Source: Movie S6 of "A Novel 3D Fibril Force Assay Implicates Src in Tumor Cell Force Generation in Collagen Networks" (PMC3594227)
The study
The authors built an assay to measure forces exerted by tumour cells in a 3D fibrillar collagen network. MDA-MB-231 human breast cancer cells stably expressing GFP-tagged wild-type or constitutively active Src sit in collagen I on a soft polyacrylamide gel (about 100 Pa) containing fluorescent tracer beads. 3D bead motion gives gel deformation, from which stress at the gel surface is calculated.

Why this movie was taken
It shows the force analysis for one cell over a full time series. The caption says GFP-wild-type Src; no label in the frames confirms this. Left, "Cell + Beads": GFP-Src cell (green), beads in the gel beneath (magenta); collagen is not shown. Middle: heat map of displacement amplitude. Right: heat map of traction (stress) amplitude. Units are not printed, and colour-bar ranges differ between frames. Zero reference is each bead's median position over all timepoints. Methods give one stack every 20 min for 8 h, 20× objective; no clock or scale bar is printed.

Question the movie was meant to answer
Where and how strongly is the gel beneath the cell deformed and stressed, and does this change over time?

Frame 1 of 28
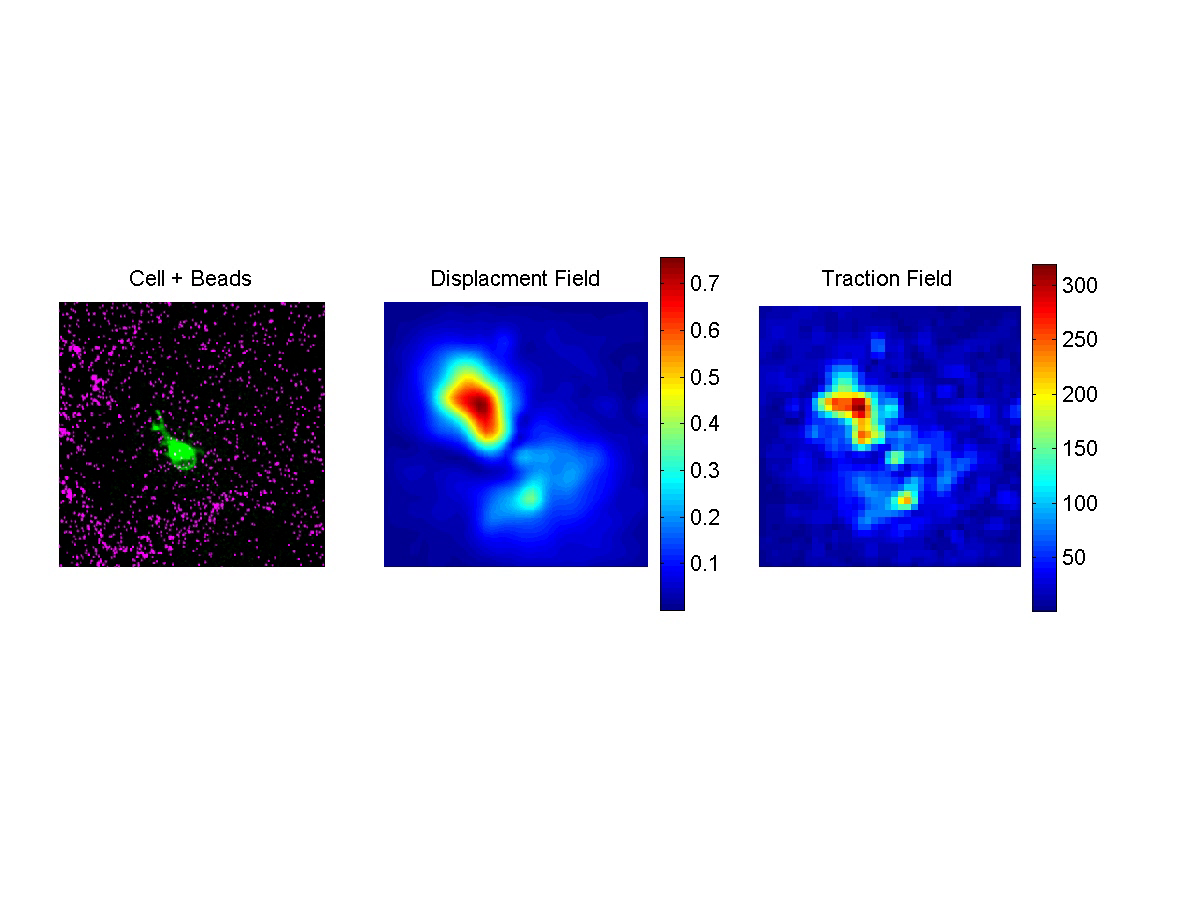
An MDA-MB-231 breast cancer cell expressing GFP-Src, a tyrosine kinase that promotes adhesion turnover in invasive breast cancer cells [PMC2653743], sits in collagen I above a very soft bead-filled gel. In such cells, actomyosin tension normally passes through integrin adhesions into collagen fibres; here the fibres should relay that load to the gel, whose beads then move. The experiment asks where this load reaches the gel and how it changes as the cell extends, retracts or remodels its adhesions.

At the start the cell is polarised, with a compact body and one thin protrusion. The strongest gel deformation (about 0.75 on the scale) and stress (about 320) lie at and just beyond the protrusion's tip, not under the body. A weaker patch lies off the opposite side, with little displacement between the two. These maps show only amplitude, but in a companion recording of the same cell the protrusion slopes down toward the gel, and beads near its tip are displaced toward the cell. Beads behind the body also lie slightly inward. The cell is therefore probably contracting along its long axis, far more strongly in front. Because zero is each bead's median position, this means the protrusion pulls harder now than it usually does; it does not give the absolute force.

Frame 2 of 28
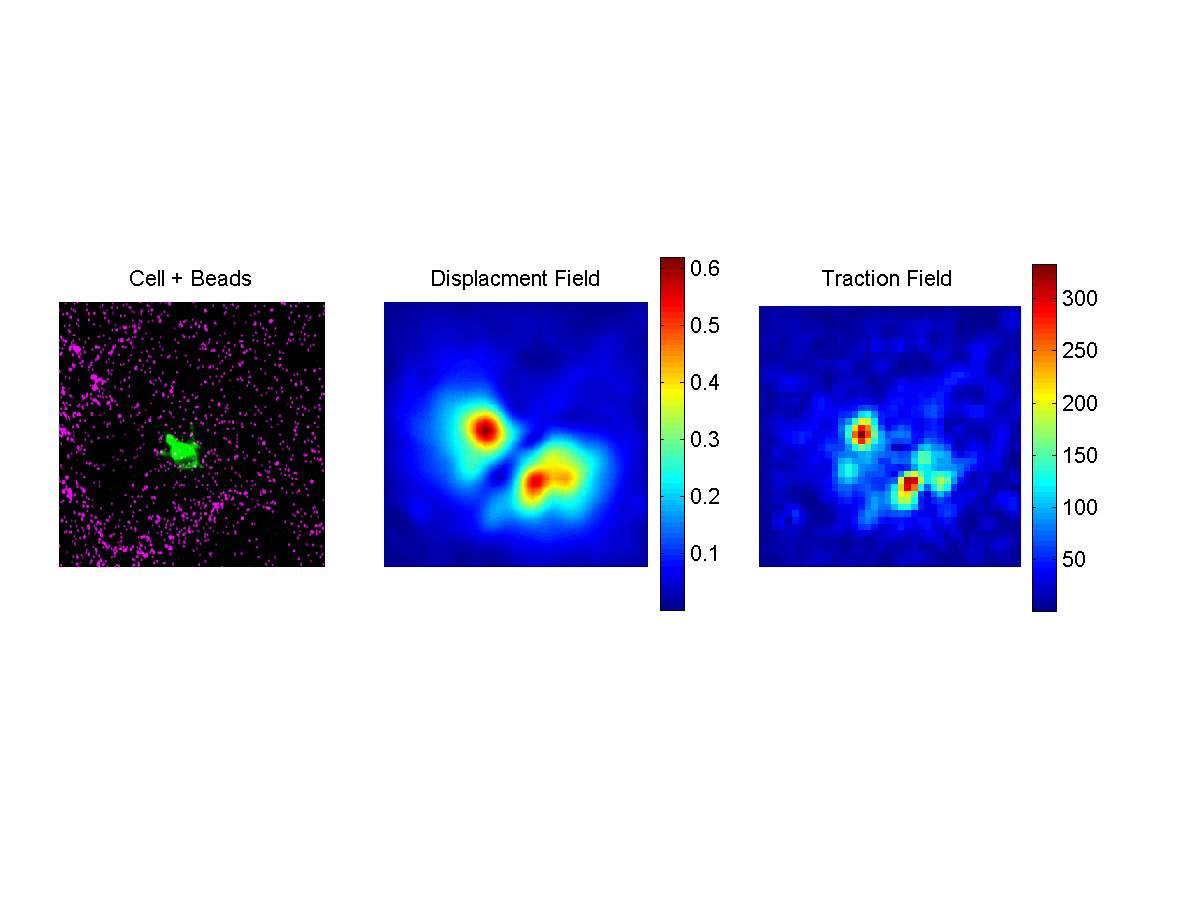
The cell withdraws its thin protrusion into a compact, ragged-edged body, and the load on the gel moves inward with it. Gel around the former tip returns toward its median position, while a tighter hot spot now sits just off the body's edge on that side. This probably reflects adhesions at the tip releasing or sliding while actomyosin keeps pulling through attachments nearer the body.

The opposite side has strengthened: displacement there rises from about 0.35 to 0.55 and stress from roughly 220 to 330, while displacement on the protrusion side falls to about 0.6. The two poles are now nearly matched, with little displacement between them. In the companion recording, beads at the rear pole are all displaced toward the cell and most at the front are too, which supports a contractile dipole. Losing its shape polarity has therefore not made the cell slack; peak stress holds at 320 to 330. The relaxation at the old tip confirms a strong early pull there, although the median reference still prevents reading these values as absolute force.

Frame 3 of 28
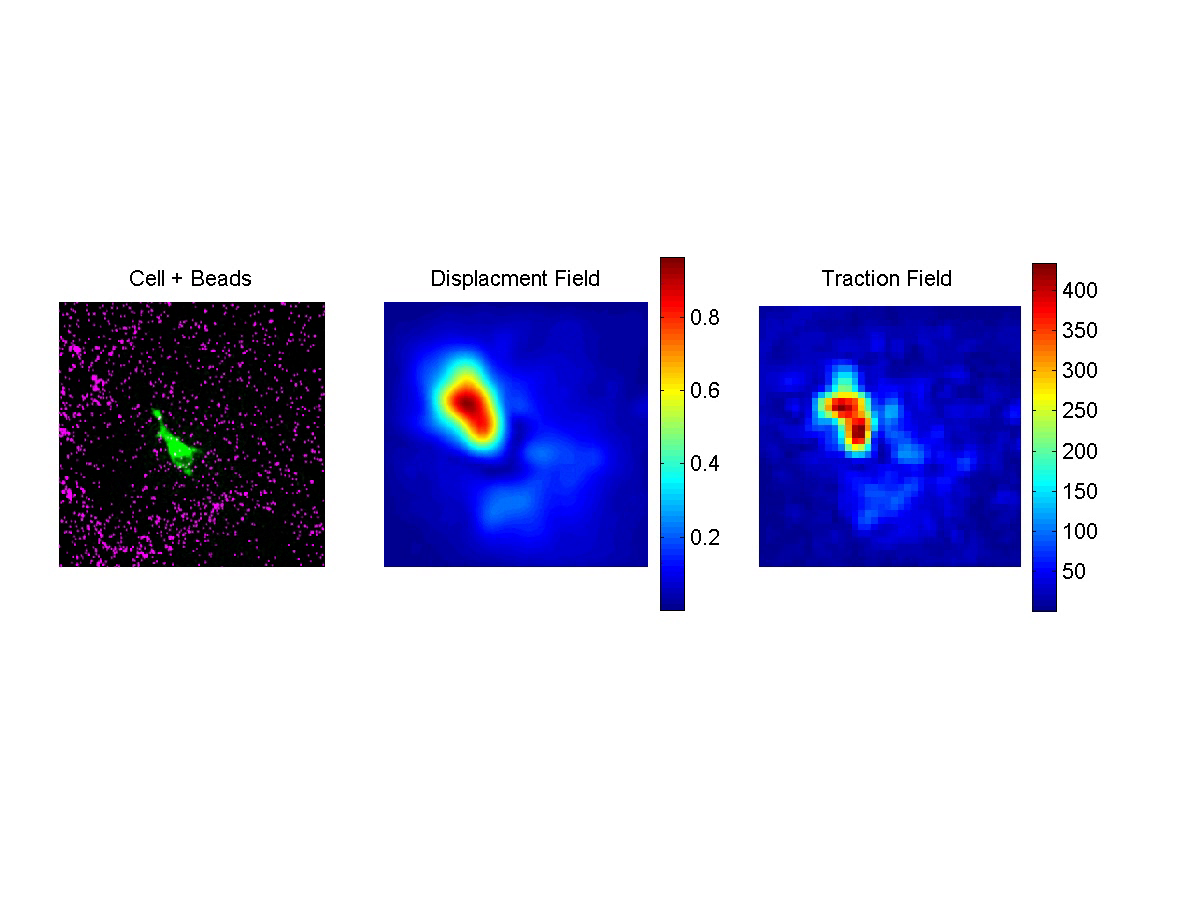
The cell sends a thin protrusion back out along its earlier axis, with a short spike at its rear, and the gel on the protrusion side becomes the most heavily loaded so far: displacement rises from about 0.6 to 0.95, and peak stress from about 330 to 430. The stress runs from just beyond the new tip back beside the protrusion to the previous hot spot. The cell has therefore probably added grip farther out while keeping its inner attachments, with actomyosin pulling on both through collagen. A growing tip could also load the gel by pushing outward, but beads around it in the companion recording are displaced toward the body, so the cell is pulling.

The opposite side falls from about 0.55 to 0.25 in displacement and from roughly 300 to near 100 in stress, despite the new rear spike. The spike rises away from the gel in the side view, so it may simply not reach it. Adhesions there may also have slipped or released, but a steady pull close to the median state would look weak too. The lopsided map therefore does not show truly unbalanced force, and the near-matched poles were short-lived.

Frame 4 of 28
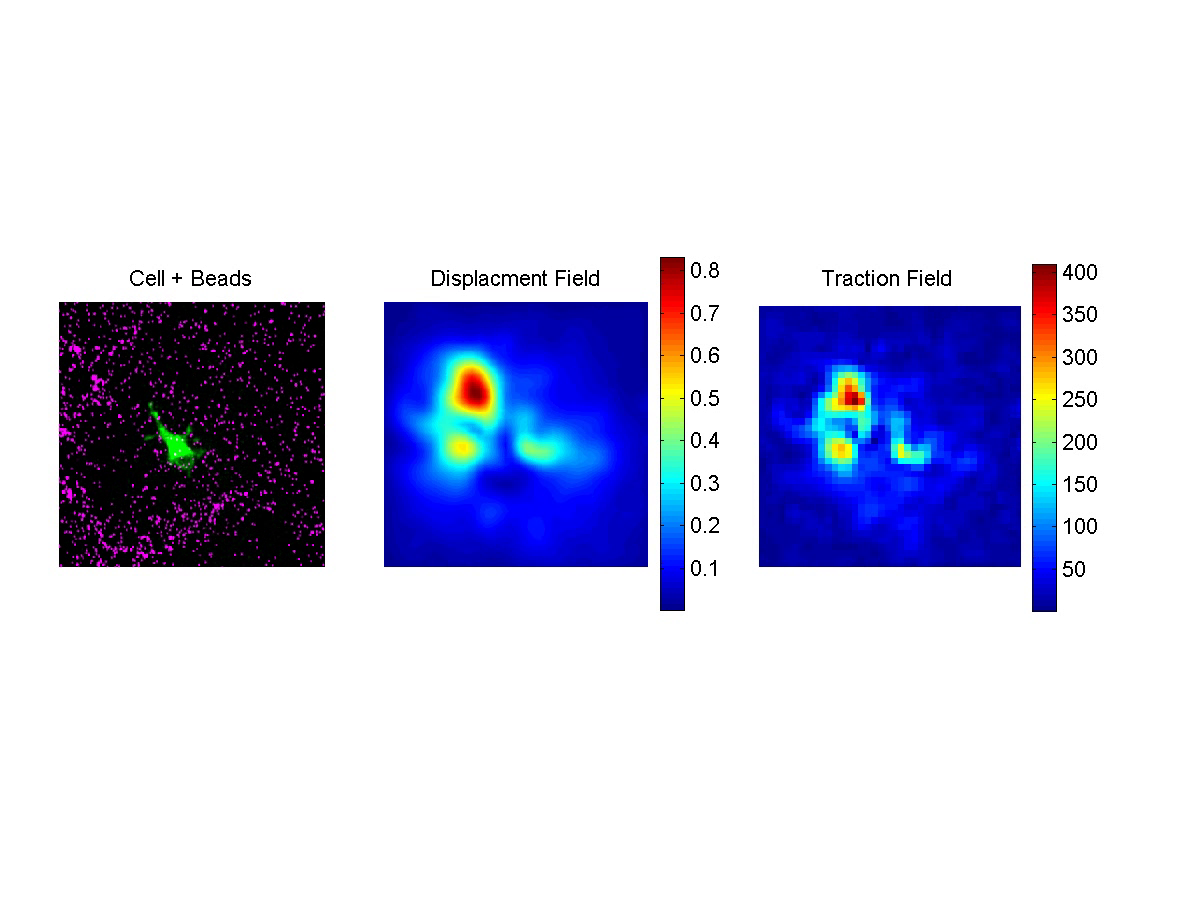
The cell extends its protrusion slightly farther and puts out thin spikes on both flanks, and its load on the gel splits from one elongated patch into separate foci. The strongest lies just beyond the protrusion's tip (about 0.8 in displacement, 400 in stress). A second lies off the near flank (about 0.55 and 280), just beyond a thin side branch. Between these two, the gel beside the protrusion that was most displaced drops to roughly 0.3 to 0.4. The inner grip inferred there was therefore probably short-lived, with load passing to adhesions or collagen fibres farther out and to the new side branch. The dip could also mark where pulls in different directions cancel.

Across the body, a compact focus strengthens from about 0.2 to 0.4 in displacement and from roughly 115 to 250 in stress, just off a stubby spike on that flank, while the patch farther behind the body fades. This three-site layout, each site close to a process, suggests the cell contracts against several attachments, so a simple long-axis dipole no longer describes it well. Peak stress falls only slightly, from about 430 to 400, so the main change is in where load lands.

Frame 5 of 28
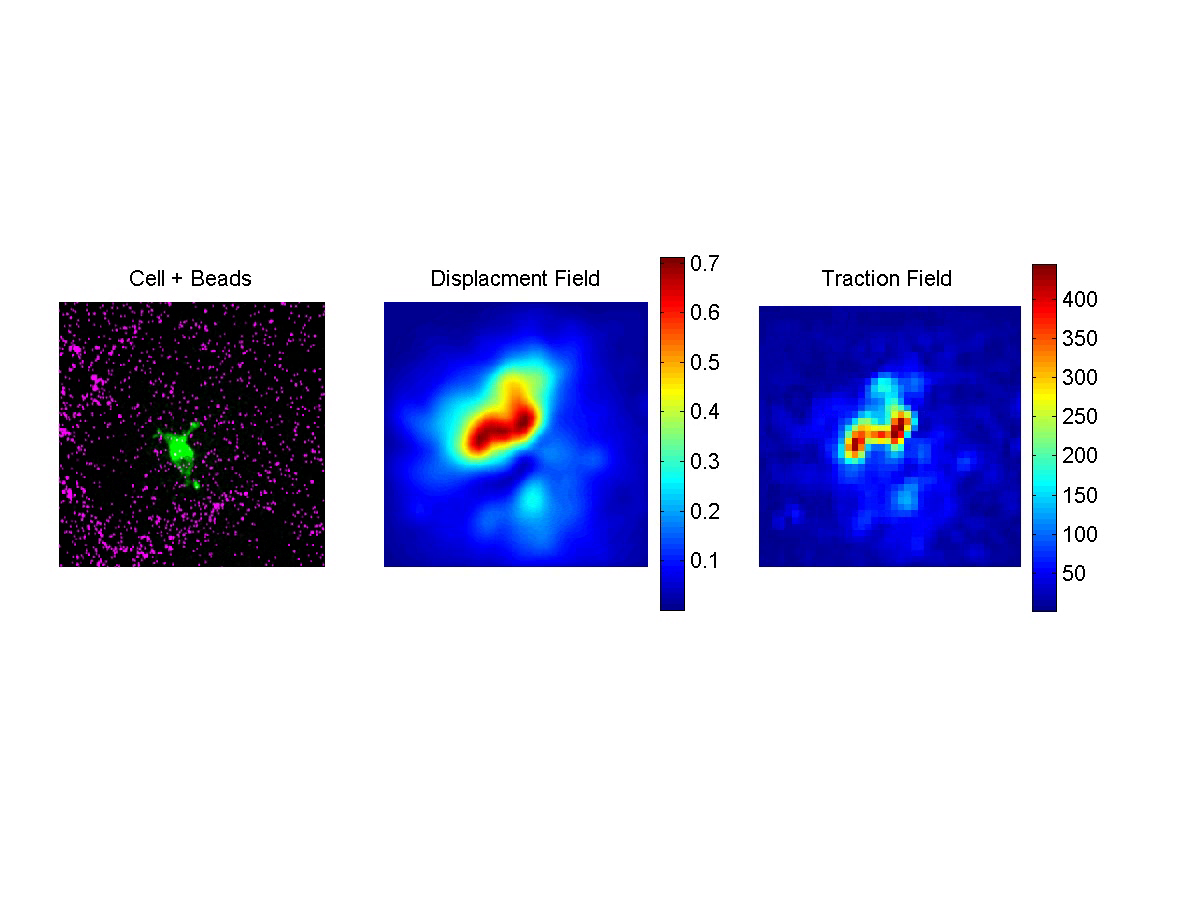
The cell withdraws its long protrusion and becomes multipolar, with two short processes flanking the old protrusion's base and a longer one on the opposite side. Load on the gel reorganises to match. Gel at the former tip falls from about 0.8 to 0.3 in displacement and loses most of its stress, while two foci of about 0.7 and over 400 now lie close to the ends of the short processes, joined by a stressed band. A weaker focus (roughly 0.28 and 150) sits just beyond the opposite process, and the earlier focus beside the body fades.

The cell has probably released its distant attachment and pulled on new or strengthened adhesions nearer the body, the kind of turnover Src regulates, though adhesions are not visible here. Some recoil of stretched collagen could contribute. Peak stress rises slightly, to about 440, as peak displacement drops, so retraction again relocates load without clearly weakening it. The pairing of foci with processes supports multi-site contraction.

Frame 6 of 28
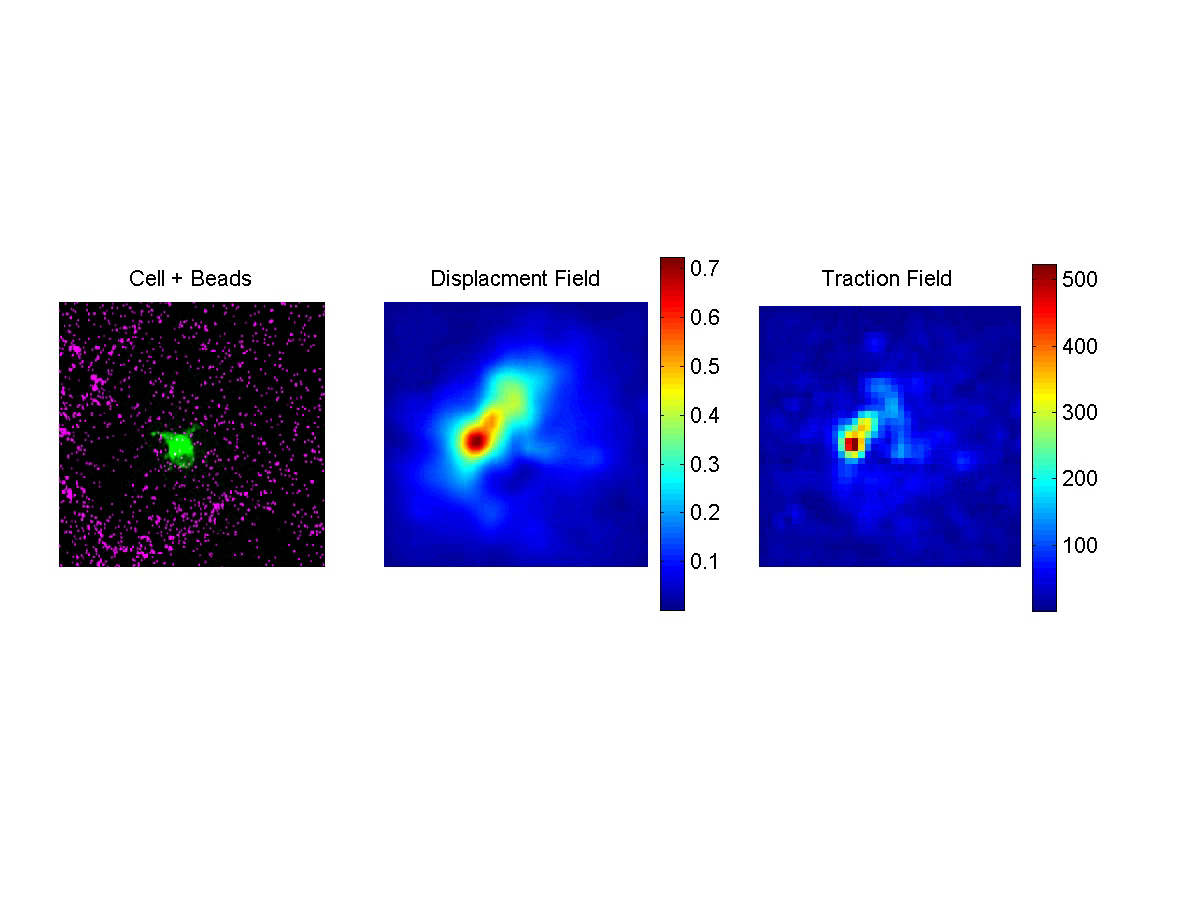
The cell withdraws the process opposite the old protrusion and rounds its body on that side. Its load on the gel now concentrates at one of the two short processes. At the tip of that process, which is slightly longer, displacement holds near 0.7 while peak stress rises from about 440 to 520. The gel beyond the withdrawn process falls from roughly 0.28 to 0.1 and loses most of its stress; in the companion recording its beads now sit slightly outward of their median, as expected if the cell let go there.

The other short process stays extended, yet its focus drops from about 0.7 to 0.4 in displacement and from over 400 to roughly 150 in stress. Having a process is therefore not enough to load the gel, which qualifies the earlier pairing of foci with processes. Its adhesions may have slipped or weakened, with tension passing to the remaining strong grip, though gel pulled close to its median position would also look quiet. The counterforce is probably spread through collagen.

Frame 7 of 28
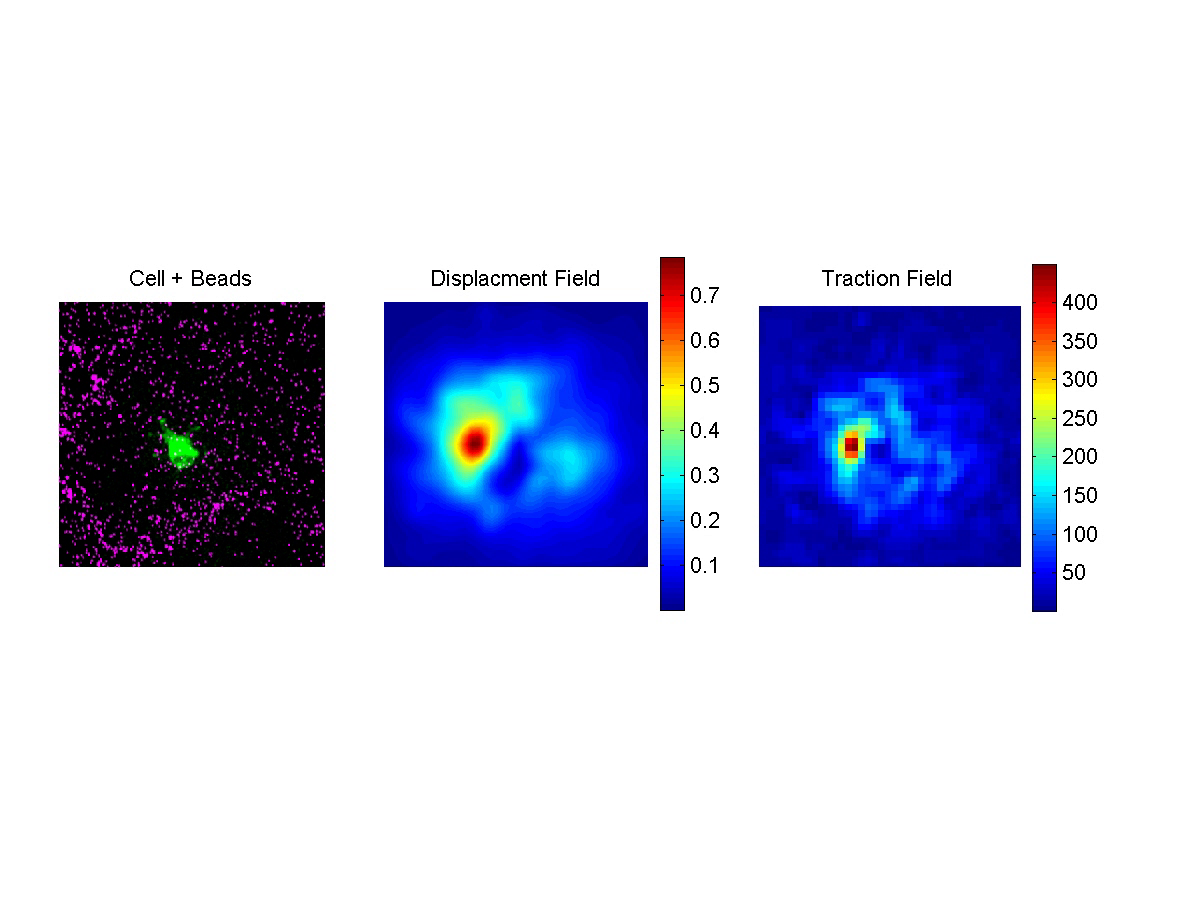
The cell withdraws the process at its strong grip, keeps the opposite short one only faintly, and sends a thin new one out beside the old strong site, while its load spreads around the body. The strongest focus barely moves even though only faint GFP-positive specks now lie near it. Displacement there rises slightly, from about 0.72 to 0.78, and peak stress falls from about 520 to 450. Beads at this site are still displaced toward the body in the companion recording, so the cell probably still pulls on it through collagen, or through thin extensions that barely show. Remodelled fibres could also hold the gel displaced for a time.

Gel beyond the new tip shows only modest stress, roughly 150, so this process is not yet a dominant grip. The weaker focus ahead of the cell eases from about 0.4 to 0.35. Across the body, displacement rises from about 0.15 to 0.28 and weak stress forms a broad arc, with little displacement beneath the cell. This fits contraction balanced by many weaker attachments, as suggested earlier.

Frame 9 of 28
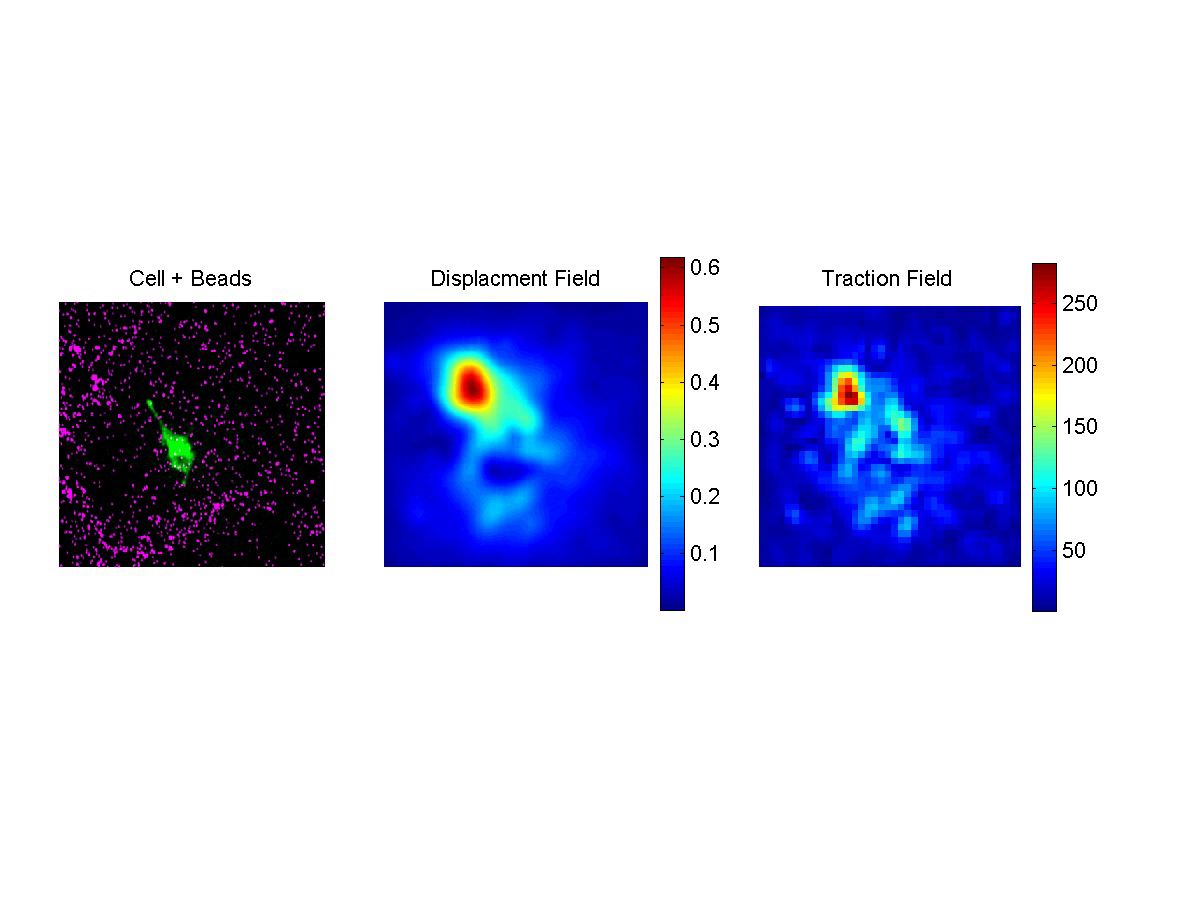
The cell extends its new thin process, which slopes down to the gel in the side view of a companion recording, and moves its main grip from beside the body to the process tip. The handover appears stepwise. As the process lengthens, gel at its tip rises to about 0.84 in displacement and just over 400 in stress, while the old flank site is still loaded at about half those values. The flank then largely relaxes although the tip advances little further. New tip adhesions, or collagen fibres they engage, probably take up actomyosin tension before the flank attachment fully releases. The weak grip of the last note has thus become dominant.

Meanwhile the cell briefly puts out a rear process and mostly withdraws it. That process rises away from the gel, and displacement behind the cell stays weak (about 0.2), so a process probably loads the gel only where it reaches toward it. Tip values then fall to about 0.6 and 280, the lowest peak stress so far, with the front process still extended. The tip adhesion may be slipping or contraction easing. The body elongates along this axis, and a lopsided long-axis dipole partly returns.

